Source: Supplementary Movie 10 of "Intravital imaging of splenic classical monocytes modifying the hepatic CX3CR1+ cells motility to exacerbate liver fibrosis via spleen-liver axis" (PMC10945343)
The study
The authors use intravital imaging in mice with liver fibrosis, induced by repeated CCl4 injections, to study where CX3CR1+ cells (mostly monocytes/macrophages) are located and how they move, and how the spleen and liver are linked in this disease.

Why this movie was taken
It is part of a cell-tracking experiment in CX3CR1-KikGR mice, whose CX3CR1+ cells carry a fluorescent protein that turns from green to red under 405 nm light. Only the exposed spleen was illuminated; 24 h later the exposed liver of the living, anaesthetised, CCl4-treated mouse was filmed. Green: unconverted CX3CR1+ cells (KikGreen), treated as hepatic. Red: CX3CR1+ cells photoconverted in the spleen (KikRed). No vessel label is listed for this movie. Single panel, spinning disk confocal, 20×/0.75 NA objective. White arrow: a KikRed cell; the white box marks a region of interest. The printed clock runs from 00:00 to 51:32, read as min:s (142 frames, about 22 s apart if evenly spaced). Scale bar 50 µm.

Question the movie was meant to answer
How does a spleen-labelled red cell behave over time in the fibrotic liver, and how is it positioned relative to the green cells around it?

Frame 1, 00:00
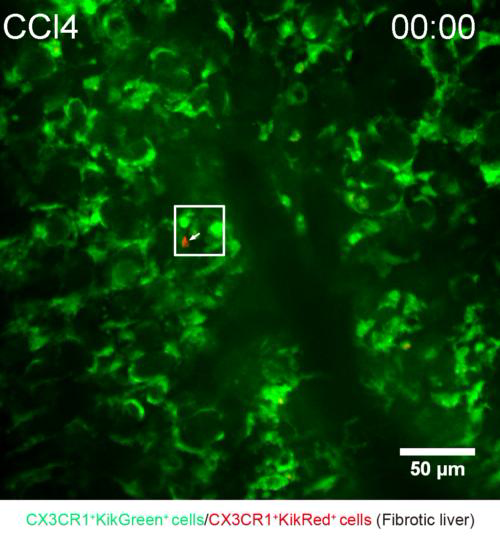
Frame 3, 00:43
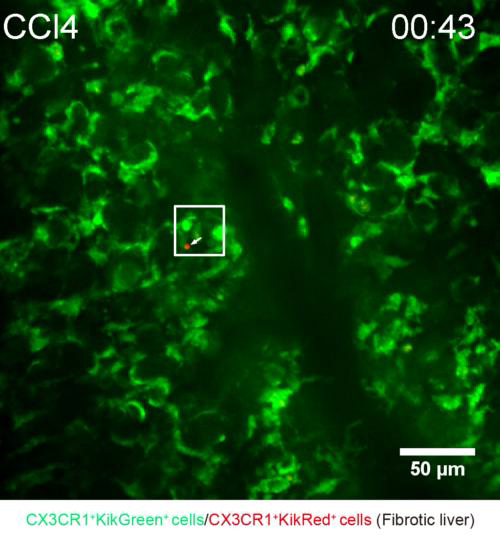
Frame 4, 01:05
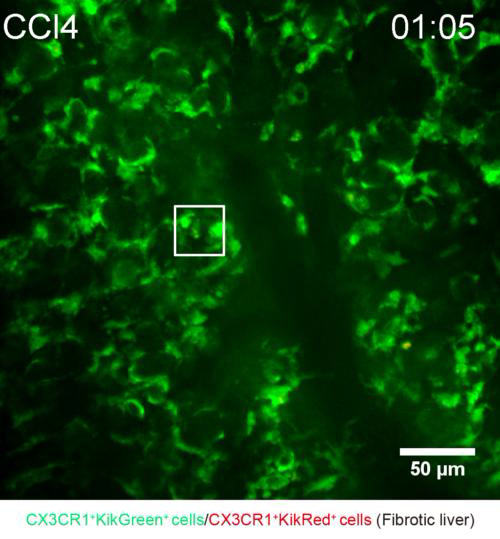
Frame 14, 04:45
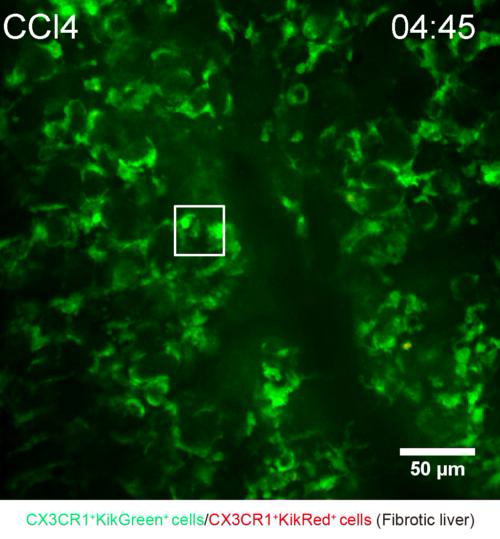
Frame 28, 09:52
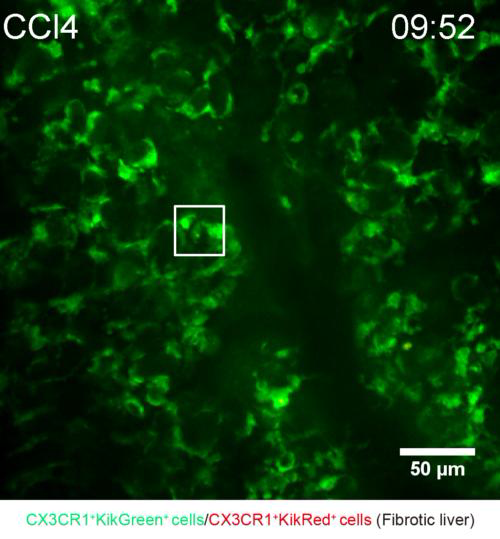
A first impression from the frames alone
A spleen-labelled signal keeps a small territory and revisits the same sites for 51 min. Frames: the KikRed profile appears at a few recurring places: its first site (frames 1-3, about 16-19, 76-85), above the crescent (33, 64-65, 113, 133) and the band-facing side of the bright neighbour (121-125, 140-142). All lie within about 35 µm, while the flanking KikGreen cells hold position. Established: crawling CX3CR1+ monocytes normally move along vessels and would be expected to cover more ground than this. Inference: local cues, such as chemokine, adhesion ligands or debris held by these few phagocytes, may trap the cell in a beat a few cells wide. The red signal is visible in fewer than half the frames, so a depth loop or two cells remains possible.

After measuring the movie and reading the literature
Spleen-derived red signal keeps returning to one spot
At one site in one scarred mouse liver, a small red-labelled signal from the spleen reappeared in 11 separate episodes over 51 minutes, 9 of them on one short curved path, but the film cannot show whether it is one cell or whether anything is holding it there.

What cannot be tested comes first. This movie has one site, one plane, no vessel label and no second mobile red cell. Whether the signal is one cell, whether it lies in a sinusoid, and what might hold it there all remain open.

The observation itself holds. A red, spleen-labelled signal appears in 49 of 142 frames by detection and 70 by the authors' arrows, in 11 episodes over 51 min. All 50 moving detections in the 333 µm field are here; the other red is fixed at three points. The farthest two positions are 37 µm apart. Drift is under 1 px and the neighbouring green cells barely move.

The positions mostly follow an inverted-U line with a radius of 14.5 µm. Leaving out each episode in turn, 9 of 11 are predicted to 2.5 µm or better; frames 78-82 and 87 miss by 6-7 µm. Random placement does as well in 0.7-2.8% of trials, a moderate result for a pattern noticed first and tested afterwards. The two longest runs crawl in opposite directions over overlapping track, at a median speed over all visible runs of about 4 µm/min, within the published range for crawling liver monocytes (PMC4072804).

The proposed trap is not established. A free walker on a line, using the measured steps and visible frames, covers a median of 43-70 µm; the real signal covered 48 µm. The test would see a 20 µm trap in 75-100% of simulations but a 48 µm one in only 17-33%. So the claim that a patrolling cell should have gone further is unsupported here, while a trap as wide as the arc stays possible. A bent sinusoid or cell border would suffice, but is inferred.

Several measurements count against a simple one-cell story. Frame 109 has two red spots, and Figure 6L prints two blobs at 24:51 and 39:28. The object is about 3 µm wide at half-maximum. It stays bright late while a fixed red spot fades. Averaged unmarked frames show nothing. After frame 61 the fixed spot is too faint to rule out focus change in the gaps.

The behaviour did not repeat: in S11, the only comparable movie, the red cell stays put in 61 of 61 frames.

The paper displays eight time points of this box and reports frequent contact with several green cells. I found no arc or revisit analysis in the text passages, Figure 6, S17, S18 or legends read. Loops, hairpins and confined crawling are known for patrolling monocytes (PMC8485030). What remains is a single instance of a known kind.

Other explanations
(1) A local cue holds one cell in a beat a few cells wide (the reader's view), about 15%. For: 11 episodes at one site in 51 min. Against: range no smaller than a free walk on a line. Not excluded at 48 µm.
(2) Several red cells pass or stop at the same site, about 20%. For: two spots at frame 109 (also printed in Figure 6L); moving peaks reach 186 at frame 133 while the fixed red spot's median falls from about 164 to 39. Against: smooth multi-frame runs; no moving red anywhere else in the field. The fading spot is yellow and may be autofluorescence, so that comparison is weak.
(3) Red debris or a fragment carried by green or unlabelled cells, about 12%. For: half-max diameter about 3.2 µm; occasional yellow in the crescent. Against: 10-20 µm runs past near-static green cells.
(4) Noise, compression or drift, under 3%. Against: contrast, one site only, drift under 1 px. Focus change may explain some late gaps.

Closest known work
PMC4072804 (opened) is nearest: CX3CR1-GFP monocytes crawl in mouse liver sinusoids on complex tracks, independent of flow, 2-21 µm/min; near exposed schistosome eggs they slow, arrest more and stay longer. Same: organ, marker, speed range, local retention. Differs: infection, whole GFP population, no spleen label.
PMC8485030 (opened), review: patrolling monocytes make loops and hairpins in microvessels and switch to confined crawling near dense damage; healthy kidney tracks about 80 µm in about 9 min. Same: looping and confinement. Differs: no spleen-labelled cells or fibrotic liver in the passages read.
PMC5742122 (not opened; abstract only): slow patrolling on endothelium.
PMC10945343 (source, opened). Left as new: the repeated use of one arc at one site by a spleen-labelled signal in fibrotic liver, n = 1.

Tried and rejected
Noise or drift: rejected. Global focus loss: rejected for the four gaps up to frame 61 (fixed spot in 51 of 51 frames), not excluded later (6 of 32). Faint persistence in gaps: not found in the average, though that average has no matched positive control. Much tighter trapping (20 µm): unlikely under the walk model. MSD plateau as proof of trapping: not accepted; 2D MSD is limited by the arc's shape, and arc MSD is irregular (538, 246, then 767 µm² at the longest lags). The claim that all positions lie on the arc: narrowed to 9 of 11 episodes. A first S11 tracker missed the cell because its window was misplaced; corrected in a check.

